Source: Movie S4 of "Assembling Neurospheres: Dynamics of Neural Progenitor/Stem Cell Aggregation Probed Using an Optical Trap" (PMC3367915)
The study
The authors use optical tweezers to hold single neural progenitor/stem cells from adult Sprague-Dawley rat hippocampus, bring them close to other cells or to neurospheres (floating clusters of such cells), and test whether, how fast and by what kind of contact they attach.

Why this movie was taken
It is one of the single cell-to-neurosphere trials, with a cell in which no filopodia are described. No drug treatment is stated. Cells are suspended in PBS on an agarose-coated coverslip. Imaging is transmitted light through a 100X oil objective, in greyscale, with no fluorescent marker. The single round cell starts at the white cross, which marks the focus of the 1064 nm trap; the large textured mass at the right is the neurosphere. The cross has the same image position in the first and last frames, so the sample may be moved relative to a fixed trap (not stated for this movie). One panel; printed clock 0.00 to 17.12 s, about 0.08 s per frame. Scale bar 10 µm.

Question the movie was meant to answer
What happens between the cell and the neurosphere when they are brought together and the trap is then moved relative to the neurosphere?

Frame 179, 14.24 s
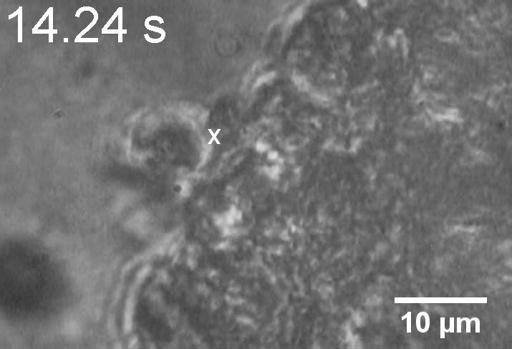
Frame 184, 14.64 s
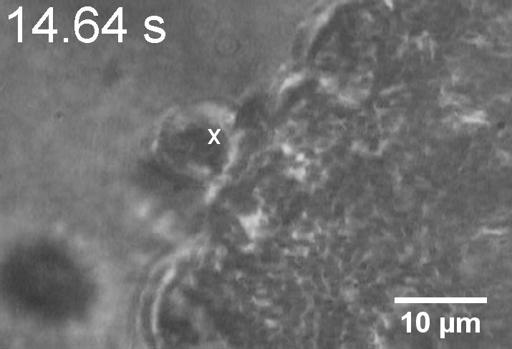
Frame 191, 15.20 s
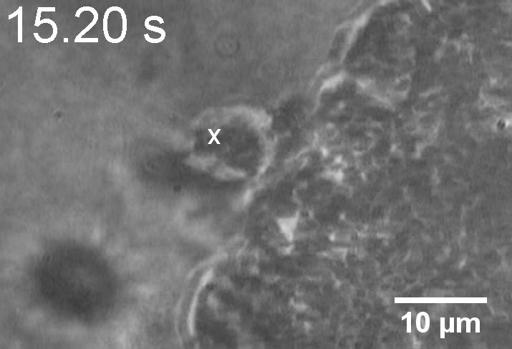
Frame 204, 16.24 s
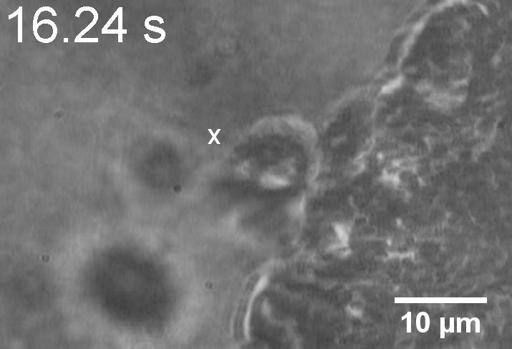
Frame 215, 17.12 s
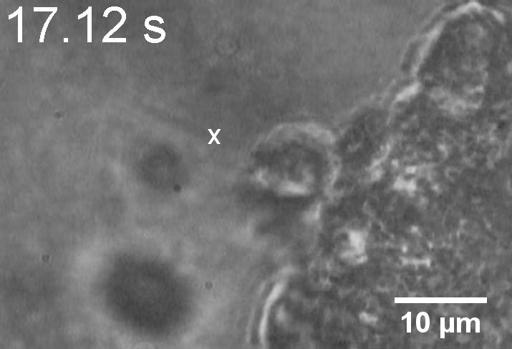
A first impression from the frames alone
A slow retreat carries the progenitor out of a trap that had held it against a much faster flow. Seen in frames: the cell passes its free resting place near frame 191, and by about frame 196 the focus is at or beyond its outer rim while it remains beside the border. The first sweep, at up to about 60 µm/s, shifted the held cell only about 1.5 µm; the retreat here is near 8 µm/s. Established knowledge: drag scales with speed, so flow should be a much weaker load here. Inference: the contact probably supplied a tensile force of at least several piconewtons, with no filopodium resolved and within about 12 s of first probable contact. The earlier recapture around frames 85-91 argues against a trap that stops working near the border, because the border was then similarly close. A change in cell depth or partial shadowing of the beam by the neurosphere remains possible.

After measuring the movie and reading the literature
Stuck cell is pulled slowly from laser trap
In one filmed event, a neural progenitor that a laser trap had held against fast flow was later carried out of the trap by a slowly receding neurosphere, lagging by more than 1 µm on the way, as expected if it had stuck to the sphere.

Tests that would settle this are missing: no bead or EGTA cell meets a neurosphere at the same depth and speed, and trap force is not calibrated. What follows is one cell and one exit.

The first reader's observation is real. While alone in the trap, the progenitor is swept at about 57-62 µm/s; it shifts 1.4 µm and springs back. A 20 µm/s sweep shifts it about 0.5 µm, so displacement follows speed, as drag in a trap should. The neurosphere then pushes the cell out. On the first retreat the cell moves about 1.1 µm towards the focus relative to the neurosphere, so the trap still works beside the border.

On the last retreat the cell passes its resting position at about frame 190 and is 3.8 µm beyond it by frame 198, with the neurosphere at only 5-10 µm/s. Flow at that speed loads the cell several times less than the flow it had survived. While leaving it lags by 1.3-1.75 µm, slowing as the neurosphere runs on, so the trap was pulling on it. A dead or shadowed trap would not give that. Afterwards it appears to return by 0.24-0.56 µm, but drift of 0.25-0.4 µm outside trap range makes this only suggestive. Rolling or a focus change may contribute to the lag.

Other movies agree within limits. In S3, the one other untreated neurosphere trial, the cell leaves with the neurosphere at about 15 µm/s as the spacing stretches by 2.5-4 µm; its later return could not be measured, because the tracking window reached the image edge. Both non-adhering controls stay in the trap, 2 of 2: S6 (EGTA, cell-cell), with the partner leaving at 3-12 µm/s, and S8 (Cyt-D, filopodial contact), with the neurosphere leaving at up to 26 µm/s. Neither matches this geometry. S7 leaves too fast to exclude drag.

The force, roughly 3-4 pN or more, is inferred from Stokes drag and unchanged trap strength. It lies below the paper's escape forces of 6-18 pN. The molecules involved are untested.

The biological conclusion is the paper's own: Movie S4 and Fig 7 are presented as membrane adhesion without filopodia, and Fig 9 gives a force bound. Figs 6, 8, 12 and 13 were known from text only. What remains new is the in-movie speed comparison and the lag, which refine rather than change the claim.

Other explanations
Trap weakened by depth change or partial shadowing, about 8% as main cause. FOR: the cell's appearance changes after contact; no depth measurement exists. AGAINST: recapture at 84-90 beside the same border; the 1.3-1.75 µm lag shows a live pull at exit. Modest weakening alongside adhesion is quite possible and would lower the force estimate.

Hydrodynamic coupling (suction in the narrow gap), about 5%. FOR: it resists separation and can allow a lag; the return that would argue against it is not secure. AGAINST: by estimate, about 4 pN should open a 50 nm gap in a few tenths of a second (inference); the EGTA pair separates at comparable speed, though cell-cell.

Plain drag from stage motion, about 1%. Co-motion far from the focus is not evidence of adhesion, because the stage carries free cells too. Within trap range drag is several times below what the trap had withstood.

A second trapped object, below 1%. The blob seen from frame 191 sits at the same image place in frames 1-32; probably a fixed optical feature, a trapped particle not excluded.

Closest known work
PMC3367915 (source; opened): the same movie and same conclusion, with escape-drag force as the lower bound. What is left as new: the in-movie speed comparison and a 1.3-1.75 µm lag in one event.

PMC6614388 (opened, passages): nearest other paper. A trapped B cell is placed on a stromal cell and adhesion is scored when the trap cannot pull it away; cites the source group's ~5 s result. Same logic, different cells.

PMC12196108 (opened, passages): protocol for minimum cell-cell adhesion time by optical tweezers; trap force deliberately not measured. Same assay, different cells.

PMC4809892 (found, not opened): review of tethers at membrane contact sites pulled by optical tweezers.

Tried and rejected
Return towards the neurosphere as firm proof of elasticity: downgraded, because drift outside trap range reaches 0.4 µm. S3 return of about 3 µm: withdrawn, because the neurosphere window hit the image edge from frame 125. First tracking of frames 183-198 stuck to the cross and fixed blob; redone. First control tracking locked on fixed dirt; redone with fixed marks masked. S6 correlations are 0.51-0.81 at frames 70-72, so only 74-85 are used; S8 after frame 318 is not used. First search window was capped at 40 px and widened. A second cell entering the trap at frame 191: dropped. Co-motion far from the trap as proof of adhesion: rejected. S7: too fast to decide.

